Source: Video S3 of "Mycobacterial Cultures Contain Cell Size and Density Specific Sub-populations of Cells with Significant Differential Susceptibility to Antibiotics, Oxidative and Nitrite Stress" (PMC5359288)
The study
The authors sort mid-log phase Mycobacterium smegmatis and M. tuberculosis cells by size and density, and test how short and normal/long cells respond to antibiotics, oxidative stress and nitrite stress. They also film single cells and compare sister cells born from the same division.

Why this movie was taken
It is a live-imaging test of oxidative stress on sister cells. M. smegmatis mc2 155 from mid-log culture grows on an agarose pad with Middlebrook 7H9 medium at 37°C, in DIC (no fluorescence). 0.8 mM H2O2 is given from 0:50 to 1:50, then replaced by medium. The square at lower left shows the condition: green for 7H9 medium, red for H2O2. Coloured dots are tracking marks added by the authors; colours change when a cell divides. One tracked cell starts at left (the lower of two), one at right. Single field; images every 10 min; printed clock in h:min, 00:00 to 09:30. Scale bar 5 µm.

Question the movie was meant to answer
After an H2O2 pulse, how do the two sister cells from each division compare in later growth and division?

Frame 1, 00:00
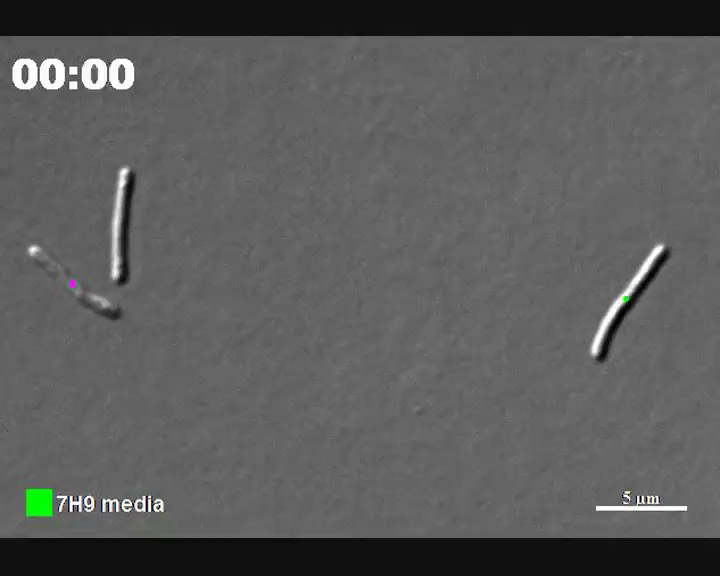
Three rod-shaped *M. smegmatis* cells sit in fresh 7H9 before any peroxide arrives, so this is the unstressed starting point. Each is about 6 to 7 µm long, with an intact outline and no obvious septum, which fits cells partway through or late in their cycle; one image cannot show whether they are growing. The tracked left cell looks fainter and grainier than its neighbour, but it lies nearly along the DIC shear direction, which flattens its relief, so this is not evidence of lysis.

From other work, mycobacteria add new wall at their poles, mostly the old one, rather than along their sides. They then build a septum, often off-centre, and snap apart into two sisters that can differ in length, pole age and inherited contents.

The H2O2 pulse will probe whether those differences matter. Peroxide crosses the envelope and reacts with ferrous iron, producing hydroxyl radicals that damage DNA, while iron-sulphur enzymes are also hit. Catalase-peroxidase KatG, AhpC and mycothiol limit the harm, and DNA repair can delay division. Because the tracked cells are still undivided, they may take the pulse as mothers, so any sister differences could reflect inherited damage and defences as well as direct exposure.

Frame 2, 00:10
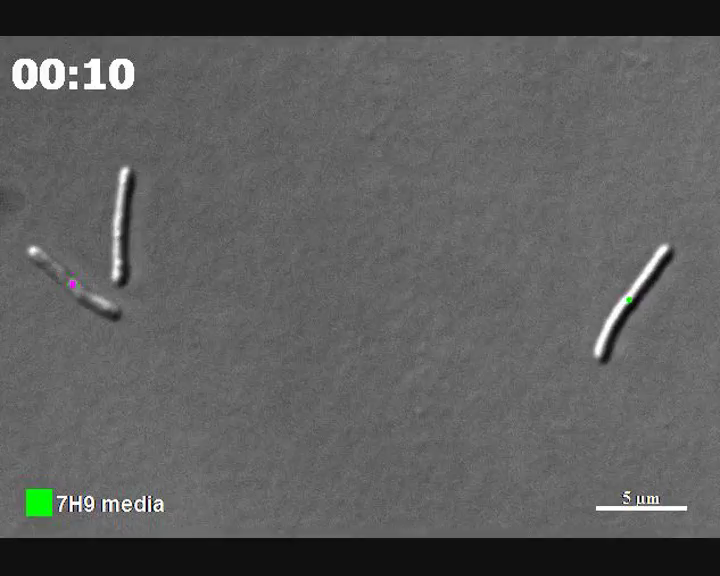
The three cells do not visibly grow or divide in these ten minutes, still in plain 7H9. The right cell's two ends move together by under half a micrometre with no change in length, so it was shifted bodily rather than extended at a pole. The left pair keep their lengths and positions.

This does not show that growth has stopped. *M. smegmatis* typically doubles in about three hours, so a 7 µm rod would add only about 0.2–0.3 µm in this time, close to what can be resolved here. A short lag while the cells adjust to the pad is also possible.

The tracked left cell now looks somewhat smoother while its untracked neighbour looks slightly more beaded, probably from a small focus change, which further weakens any reading of the graininess as damage. No constriction is visible, although the tracking marks sit near mid-cell and could hide an early septum.

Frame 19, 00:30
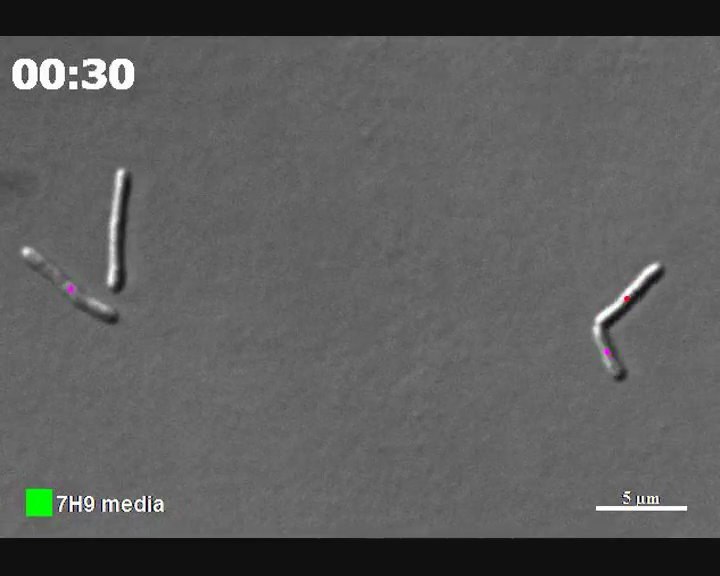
The right cell divides between 00:20 and 00:30, still in plain 7H9, giving two sisters of roughly 4.7 and 3 µm. It was still a smooth, gently curved rod at 00:20; ten minutes later it is bent sharply, with the sisters hinged at about 110°. This is V-snapping: in other work, the septum is completed first, then the outer wall tears on one side under mechanical stress, helped by hydrolases such as RipA. The septum was therefore probably already built, but not visible, in the earlier frames.

The break lies off-centre, so the sisters start with different volumes and probably different amounts of growth machinery and antioxidant enzymes. The shorter one looks fainter because it lies near the shear axis, not because it is damaged. Contrary to the first note's expectation, this pair will meet peroxide as separate newborns, about 20 minutes after separating.

The left cells remain undivided; each is perhaps 0.2 µm longer, consistent with slow growth but near the measurement limit.

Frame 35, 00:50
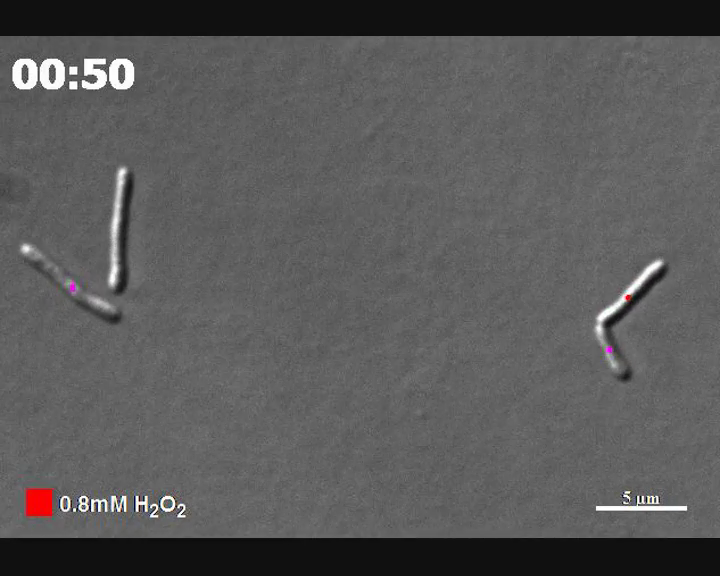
The cells reach the start of the peroxide pulse with their outlines intact and no further division, after growing slowly but measurably in plain 7H9. Since 00:00 the right family has added about 0.6 µm, the untracked rod nearly 0.4 µm and the tracked left cell about 0.3 µm, roughly a quarter to two-fifths of what a three-hour doubling would give. This slow pre-stress pace is the baseline for judging any arrest.

The right-hand sisters stay hinged at their new poles at much the same angle, so the rapid mechanical snap is over. Since 00:30 the longer sister gains about 0.2 µm and the shorter one nothing measurable, too little on its own to rank their growth, because the exact hinge point is hard to place.

The tracked left cell will enter the pulse undivided. Its slight bend and change in texture just beyond mid-cell could mark a developing septum, but both were already there at 00:30 and DIC cannot confirm one.

If peroxide has already reached the cells, it can enter within seconds and KatG and AhpC would probably begin degrading it. Oxidised iron-sulphur clusters and DNA lesions would be invisible here, appearing only later as slowed elongation or delayed division.

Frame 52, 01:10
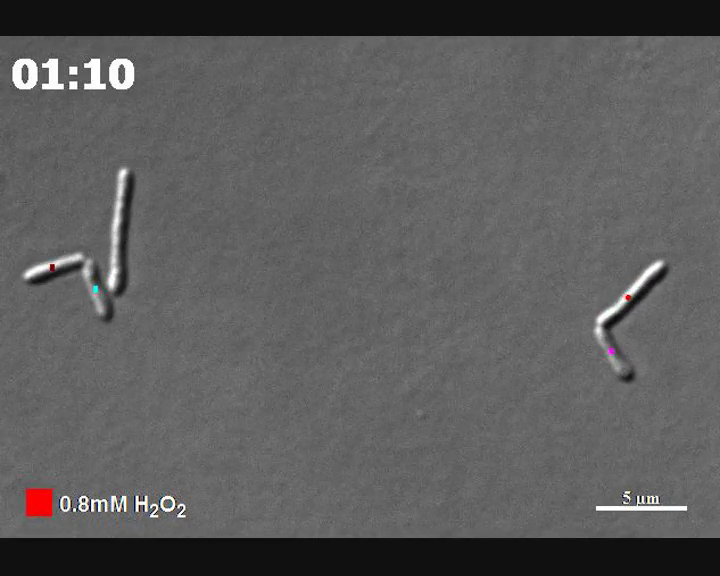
The tracked left cell completes division during the first ten minutes of peroxide, so 0.8 mM H2O2 does not block this last step. The still-joined rod at 00:50 is two sisters hinged at about 90° by 01:00, and they hold that angle to 01:10, another V-snap. Its speed suggests that the septum was already built and only the outer wall had to tear, so this says little about whether peroxide blocks earlier steps such as DNA replication or septum assembly.

Each sister is about 3.5 µm long, much closer to equal than the right pair, and both take most of the pulse as separate newborns. The sister that swung away from the shear axis now shows strong, smooth relief, which supports orientation as the cause of its mother's faint, grainy look.

The right sisters and untracked cell barely lengthen. Peroxide may be slowing growth, but elongation was already slow before the pulse, so that remains a guess.

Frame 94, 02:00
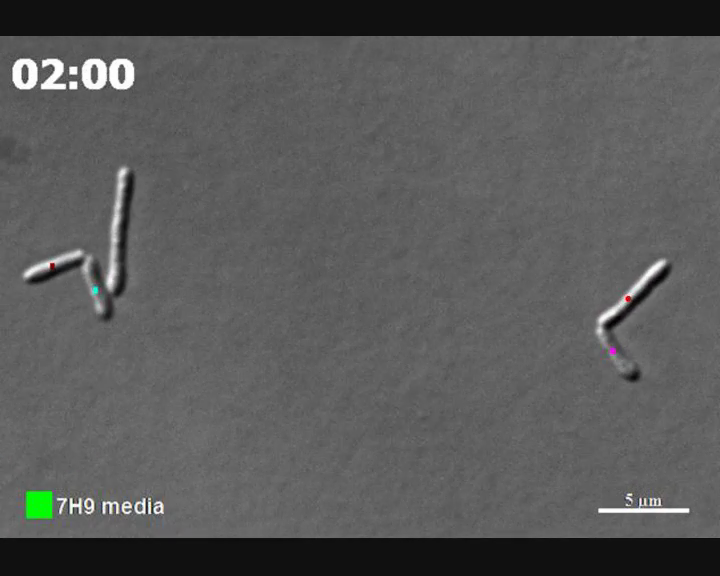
Growth slows further and nearly stops through the rest of the peroxide pulse, and the first minutes back in 7H9 bring no visible restart. With a three-hour doubling time, 50 minutes should add about 0.7 µm to a 3.5 µm sister and over 1 µm to the untracked rod. Instead, each left sister and the untracked rod gain about 0.1 µm, and the right sisters 0.1–0.2 µm each, near the error. No cell divides, and no sister outgrows its partner.

Peroxide is the likely cause. The same cells added about 1.3 µm between them in the 50 minutes before the pulse but only about 0.4–0.5 µm in the hour from 01:00 to 02:00, so a simple lag on the pad, which should ease rather than deepen with time, fits less well. Oxidised metabolic enzymes and NADPH spent on detoxification would cut energy and precursors for polar wall synthesis, while DNA lesions could hold up replication; none of these is reported here.

All five cells keep intact outlines, which argues against lysis but does not prove viability. Recovery will depend on residual peroxide clearance and repair, and later regrowth must separate paused cells from dead ones.

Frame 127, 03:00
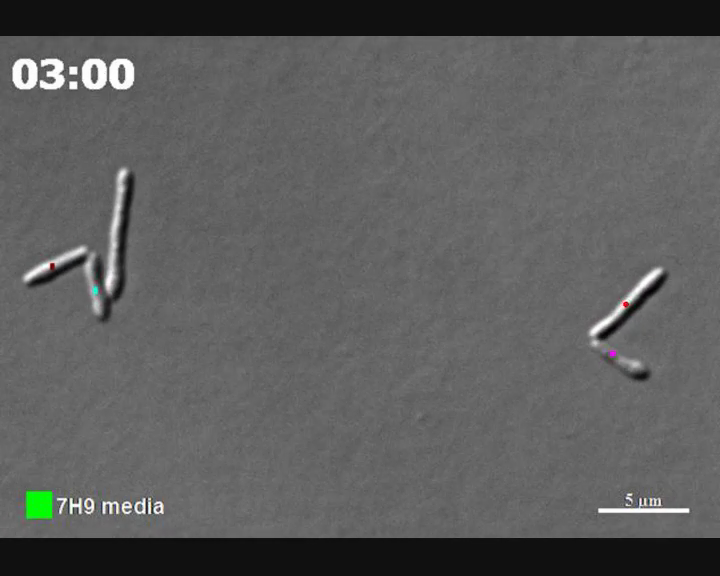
The cells may be starting to grow again 70 minutes after washout, but only weakly. The better-relieved left sister gains perhaps 0.4 µm and the longer right sister about 0.3 µm, while their partners and the untracked rod gain 0.1–0.2 µm, near the error. A three-hour doubling time would predict roughly 0.9 and 1.3 µm for those two sisters, so any restart is well below full speed. The apparent leads are too small to rank sisters, especially as the partners' faint, shear-aligned ends are hard to place.

The clearer change is at the hinges. The right pair folds from about 100° to 75°, mostly after 02:30, and the left pair closes by some 10°. The sisters probably remain tethered by outer wall, letting slight polar extension or friction with the pad rotate them; a mechanical shift could also do this, so folding alone does not prove recovery.

No cell divides or loses its outline. Slow wall synthesis during repair and redox rebalancing would fit. A pad lag fits less well, since the same cells elongated somewhat faster before the pulse than during it.

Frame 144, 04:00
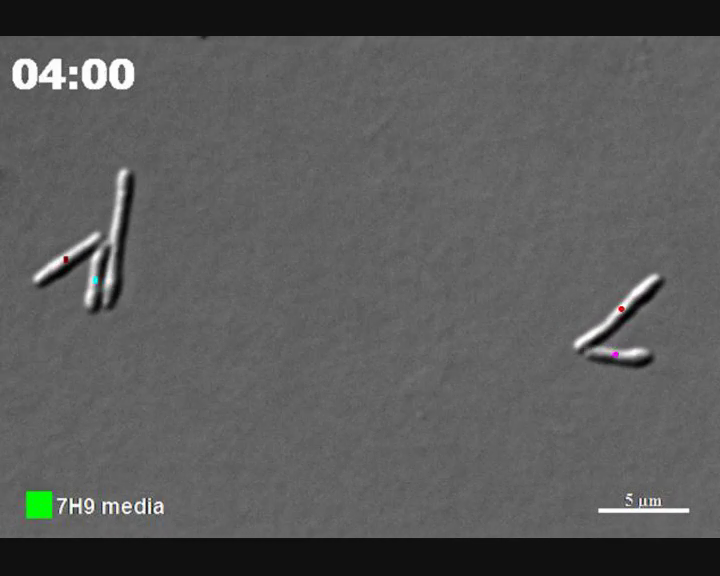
Polar growth has now clearly restarted, about two hours after washout, and unequally within each pair. The better-relieved left sister lengthens by roughly 0.6–0.7 µm to 4.4 µm, and the longer right sister by about 0.9 µm to 6.1 µm, each gaining through both half-hours. Each of their partners gains only about 0.3 µm, to 3.8 µm on the left and just under 3.6 µm on the right. Both lagging gains are near the error, because the cells are also rotating and their hinge ends are hard to place. The untracked rod gains about 0.5 µm, a smaller fraction of its length.

The two leaders reach about two-thirds of the pace expected for a three-hour doubling, so their earlier arrest was reversible. The lagging sisters may be repairing more damage or have inherited less growth machinery. The right laggard was the smaller newborn, but the left pair started nearly equal, so birth length alone is unlikely to explain the gap.

Both hinges close further, to about 45°, probably because growing sisters pivot around a remaining wall tether. No cell divides.

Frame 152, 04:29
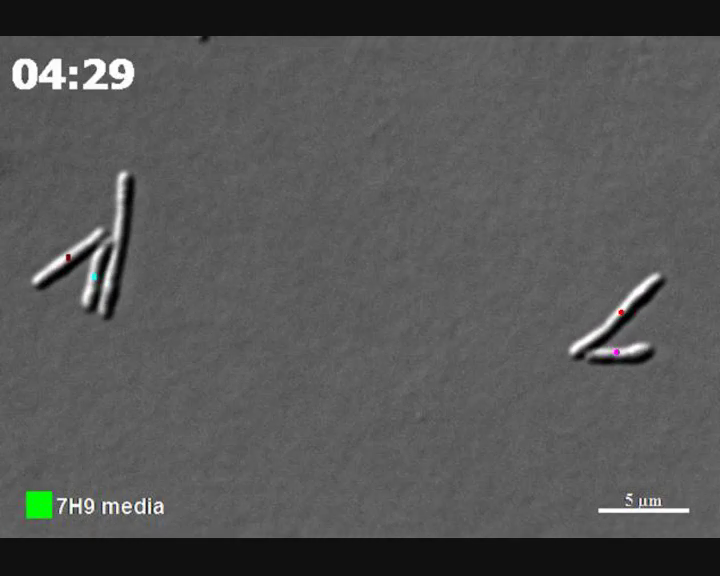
The leading sisters keep growing, and the left laggard now seems to be joining them while the right laggard does not. The better-relieved left sister gains roughly 0.4 µm to 4.75 µm, and the longer right sister about 0.45 µm to 6.6 µm, about two-thirds or more of the pace for a three-hour doubling. The left laggard gains perhaps 0.25–0.3 µm to about 4.0–4.1 µm, close to the error in half an hour because its hinge-side end now touches the untracked rod. The right laggard adds nothing and stays near 3.5 µm; its intact outline cannot tell slow repair from lost viability.

In both leaders, the hinge-side end moves more than the far end. On the right, it now projects further past its partner's end, which would fit elongation at the new pole. With no fixed wall landmark, growth at either pole plus sliding could look the same. The untracked rod gains about 0.6 µm, its lower end advancing beyond the neighbouring laggard.

The right pair folds by roughly another 10°, the left pair less. No cell divides; leaders may still be replicating or repairing DNA before septation.

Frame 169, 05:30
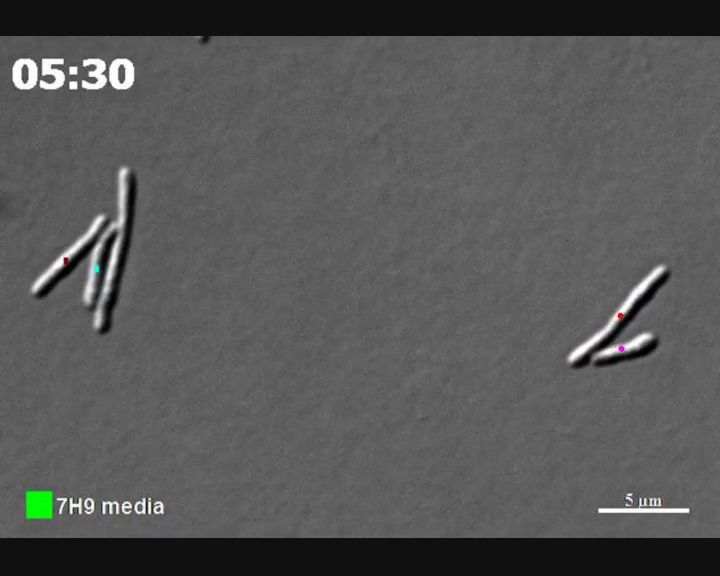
The left laggard is now clearly growing too, so its pause was a delay, not death. It gains about 0.7 µm to roughly 4.8 µm, mostly by its hinge-side end advancing along the untracked rod. That is about two-thirds of a three-hour doubling pace, close in proportion to its sister, which gains about 0.9 µm to 5.7 µm. The left pair therefore now differs mainly in when growth restarted, less in how fast it runs. The right leader gains about 0.8 µm to 7.35 µm, nearer half that pace. The right laggard adds about 0.1 µm at most, within error; it rotates with its partner, so its movement is not growth.

Both ends of each leader now spread outward, which weakens the earlier hint of growth mainly at the new pole, as rotation also moves the ends.

The untracked rod gains about 1 µm and becomes kinked near its lower end, perhaps by bending around the laggard or at an early septum. No cell divides. The right leader is now about as long as its mother was at division, so it may already be septating unseen.

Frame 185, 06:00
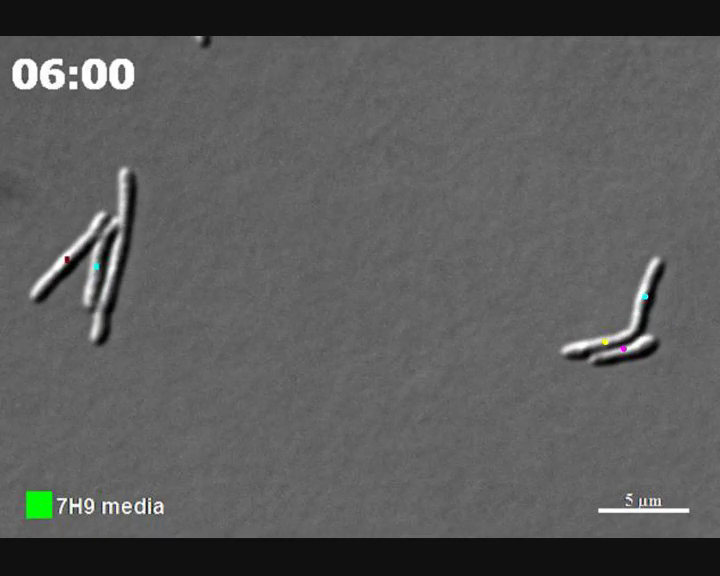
The right leading sister now completes a full cell cycle after the peroxide, while its partner still does not measurably grow. Between 05:30 and 05:50 the leader snaps into daughters of roughly 4.2 and 4.0 µm, hinged at about 120°, and they hold that angle to 06:00. The abrupt bend suggests a septum was already in place at 05:30.

About 5.3 hours separate its birth from this division, roughly two hours beyond a three-hour cycle and similar to its arrest. It divides at about 8 µm, close to its mother's length, so it resumed a paused cycle without filamenting, and any DNA damage was probably repaired well enough to divide. The right laggard stays near 3.65 µm with an intact outline, but its viability is unresolved.

The left leader gains about 0.4 µm to 6 µm and its partner about 0.35 µm to 5.1 µm, a similar proportion, so the left laggard is following its sister at much the same pace. The untracked rod gains roughly 0.7 µm, and its kink sharpens, which could be a septum well off-centre.

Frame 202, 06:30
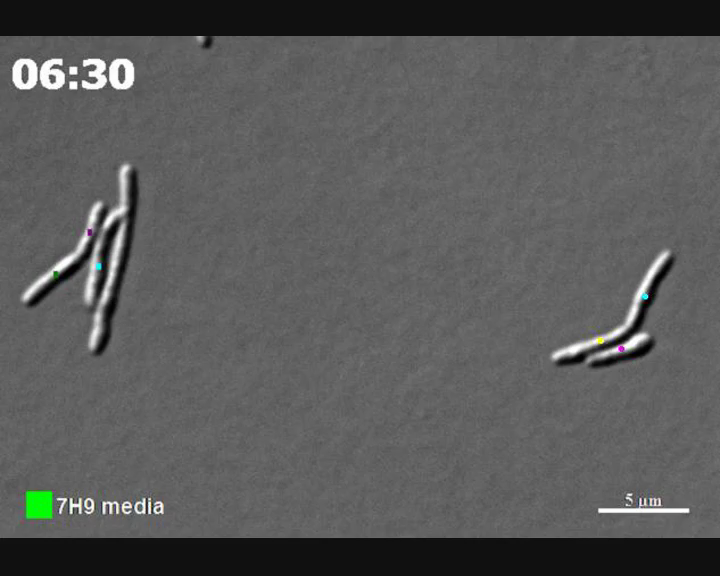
The left leading sister now also completes a cell cycle, snapping between 06:10 and 06:30 into daughters of roughly 4 and 3 µm. It divides about 5.3–5.5 hours after its birth, much like the right leader, so in both families the faster-growing sister has recovered enough to elongate and divide. The hinge bends only about 30° from straight, probably because the adjacent laggard blocks a wider snap. The off-centre split again creates unequal newborns.

The left laggard gains about 0.5 µm, and its hinge-side end curves against the untracked rod as if a growing pole were being deflected. This strengthens the case for delayed recovery, while the right laggard still shows no growth beyond error.

The right leader's daughters each gain about 0.4–0.6 µm without an obvious new lag, and their hinge opens to about 140°. The untracked rod lengthens by about 0.6 µm to over 10 µm without separating, so its septation may be delayed; its persistent kink still cannot confirm a septum.

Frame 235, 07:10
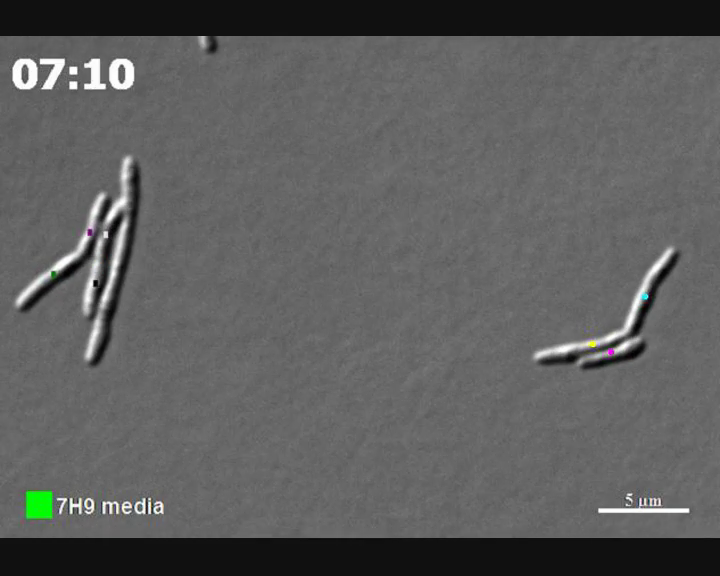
The left laggard has now probably divided too, about six hours after its birth and 30–60 minutes behind its sister. It lengthens by roughly 0.9 µm to about 6.4 µm over these 40 minutes, but unevenly: about 0.2 µm by 07:00, then over 0.6 µm in the last ten minutes, mostly at its free lower end. Polar growth at a three-hour pace would add only about 0.2 µm in that time, so the jump probably marks daughters springing or sliding apart end to end. At 07:10 the authors also replace its single tracking mark with two. No V-snap is visible, but *M. smegmatis* sisters can also separate rapidly while staying aligned (PMC4999543), and close packing would favour that here. In this pair the slower sister was delayed, not killed, which would fit slower repair or a smaller share of growth machinery.

The left leader's daughters each gain about 0.4–0.6 µm and the right leader's about 0.7 µm, so recovered growth carries into the next generation without an obvious relapse. The right laggard stays near 3.65 µm; it shifts alongside its growing niece without extending, and may be dormant or dead. The untracked rod adds about 1 µm, to nearly 12 µm, still with no clear separation, suggesting that its division lags its wall growth.

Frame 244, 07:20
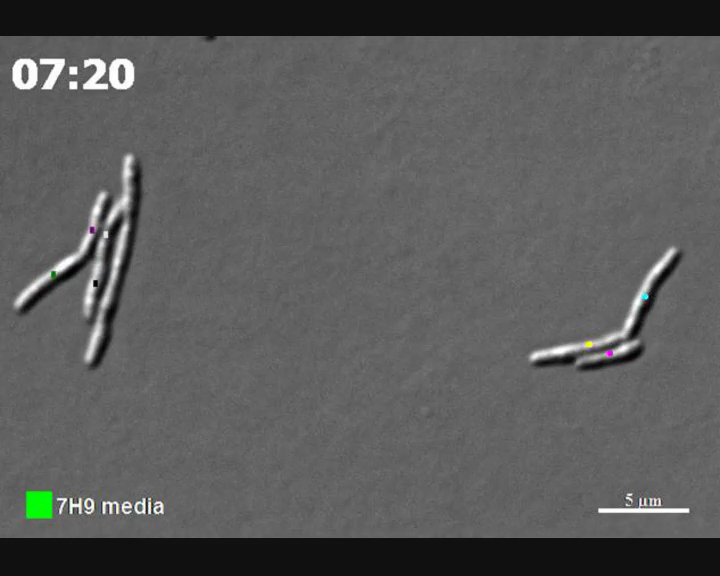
The recovered cells continue slow polar growth, with no new separation in these ten minutes. The right leader's outer daughter, alongside the laggard, extends its far end by about 0.2–0.3 µm. Its sister and the left leader's longer daughter advance by perhaps 0.1–0.2 µm, near the error. A three-hour doubling would give a 5 µm rod about 0.2 µm, so these small gains fit continued recovery but cannot rank sisters.

The right laggard shifts slightly the same way as its growing niece, both ends moving together. It is therefore probably carried by contact or a remaining wall tether rather than elongating, and its viability stays unresolved.

The left laggard's two scored daughters stay in line without a visible hinge. This neither confirms nor weakens the reported division: close packing could suppress the snap, or the outer wall may still join them. The untracked rod's kink also persists without separation.

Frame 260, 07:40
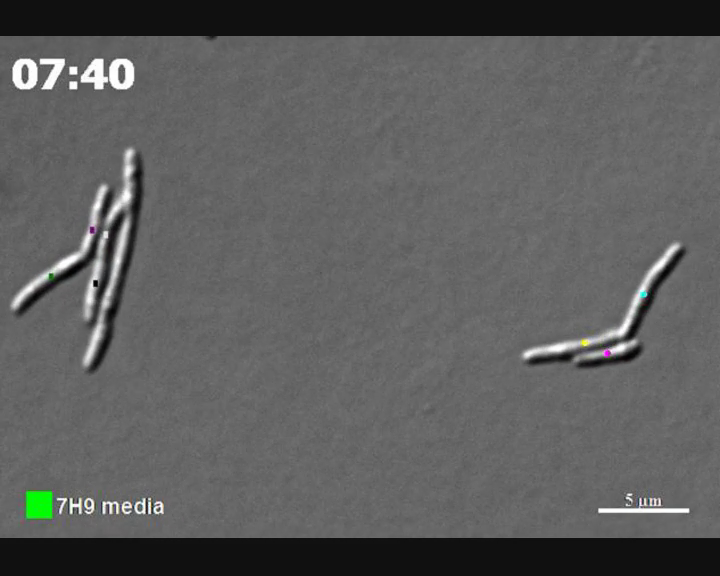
The recovered cells keep elongating after their first post-peroxide divisions, with no new separation in these 20 minutes. The left leader's two daughters together gain about 0.6 µm, shared too evenly to rank, so starting smaller has not visibly held one back. The right leader's daughters also gain about 0.6 µm between them, about two-thirds of the three-hour pace; more of it appears in the daughter away from the laggard, though their junction is hard to place. The outer ends, which are the older poles, move outward. Old-pole growth would fit, but new-pole growth pushing the sisters apart would look similar.

The left laggard's family gains about 0.6 µm, nearly all at its free lower end. That is near the three-hour pace and no slower than its sister's family, so this lineage keeps building wall after its delayed recovery. The right laggard only shifts slightly without lengthening, so dormancy and death remain indistinguishable.

The untracked rod extends at both ends, by about 0.6 µm in total to over 12 µm, with its kink unresolved. Delayed septation, or septa formed without outer-wall separation, could explain that length.

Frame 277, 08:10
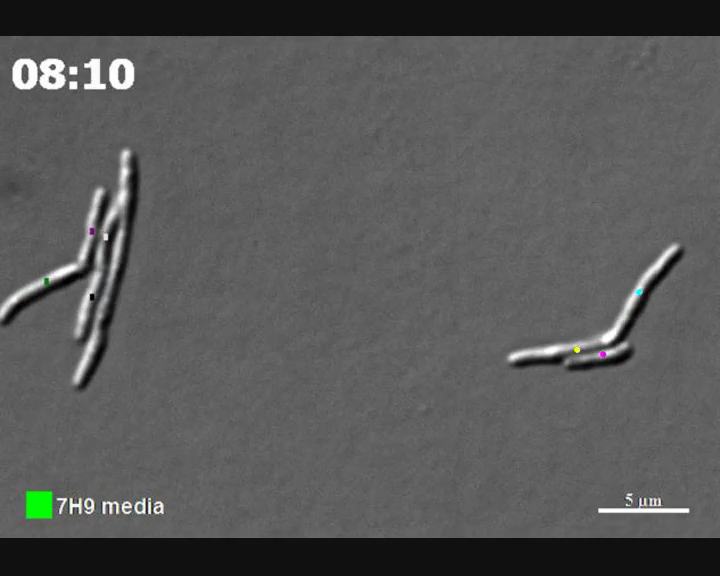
The left laggard's family now grows about as fast as its sister's, so that peroxide-delayed lineage has probably restored normal wall synthesis. Its free lower end advances by about 1 µm, and the left leader's daughters gain roughly 0.5–0.6 µm each, all near the three-hour doubling pace. The two scored laggard daughters stay wedged in line, so their separation remains unconfirmed.

The right leader's family adds about 0.7 µm, mostly in the daughter away from the laggard, though their junction is hard to place. In that cell and the left leader's shorter daughter, the hinge moves more than the free end. This weakens the old-pole hint at 07:40, but sliding still hides which pole grows.

The right laggard is displaced beside its niece without lengthening, over 7.5 hours after birth. That marks the strongest sister contrast, but dormancy and death remain indistinguishable.

The untracked rod gains about 1 µm, to 13 µm, mostly above its kink, still without visible separation.

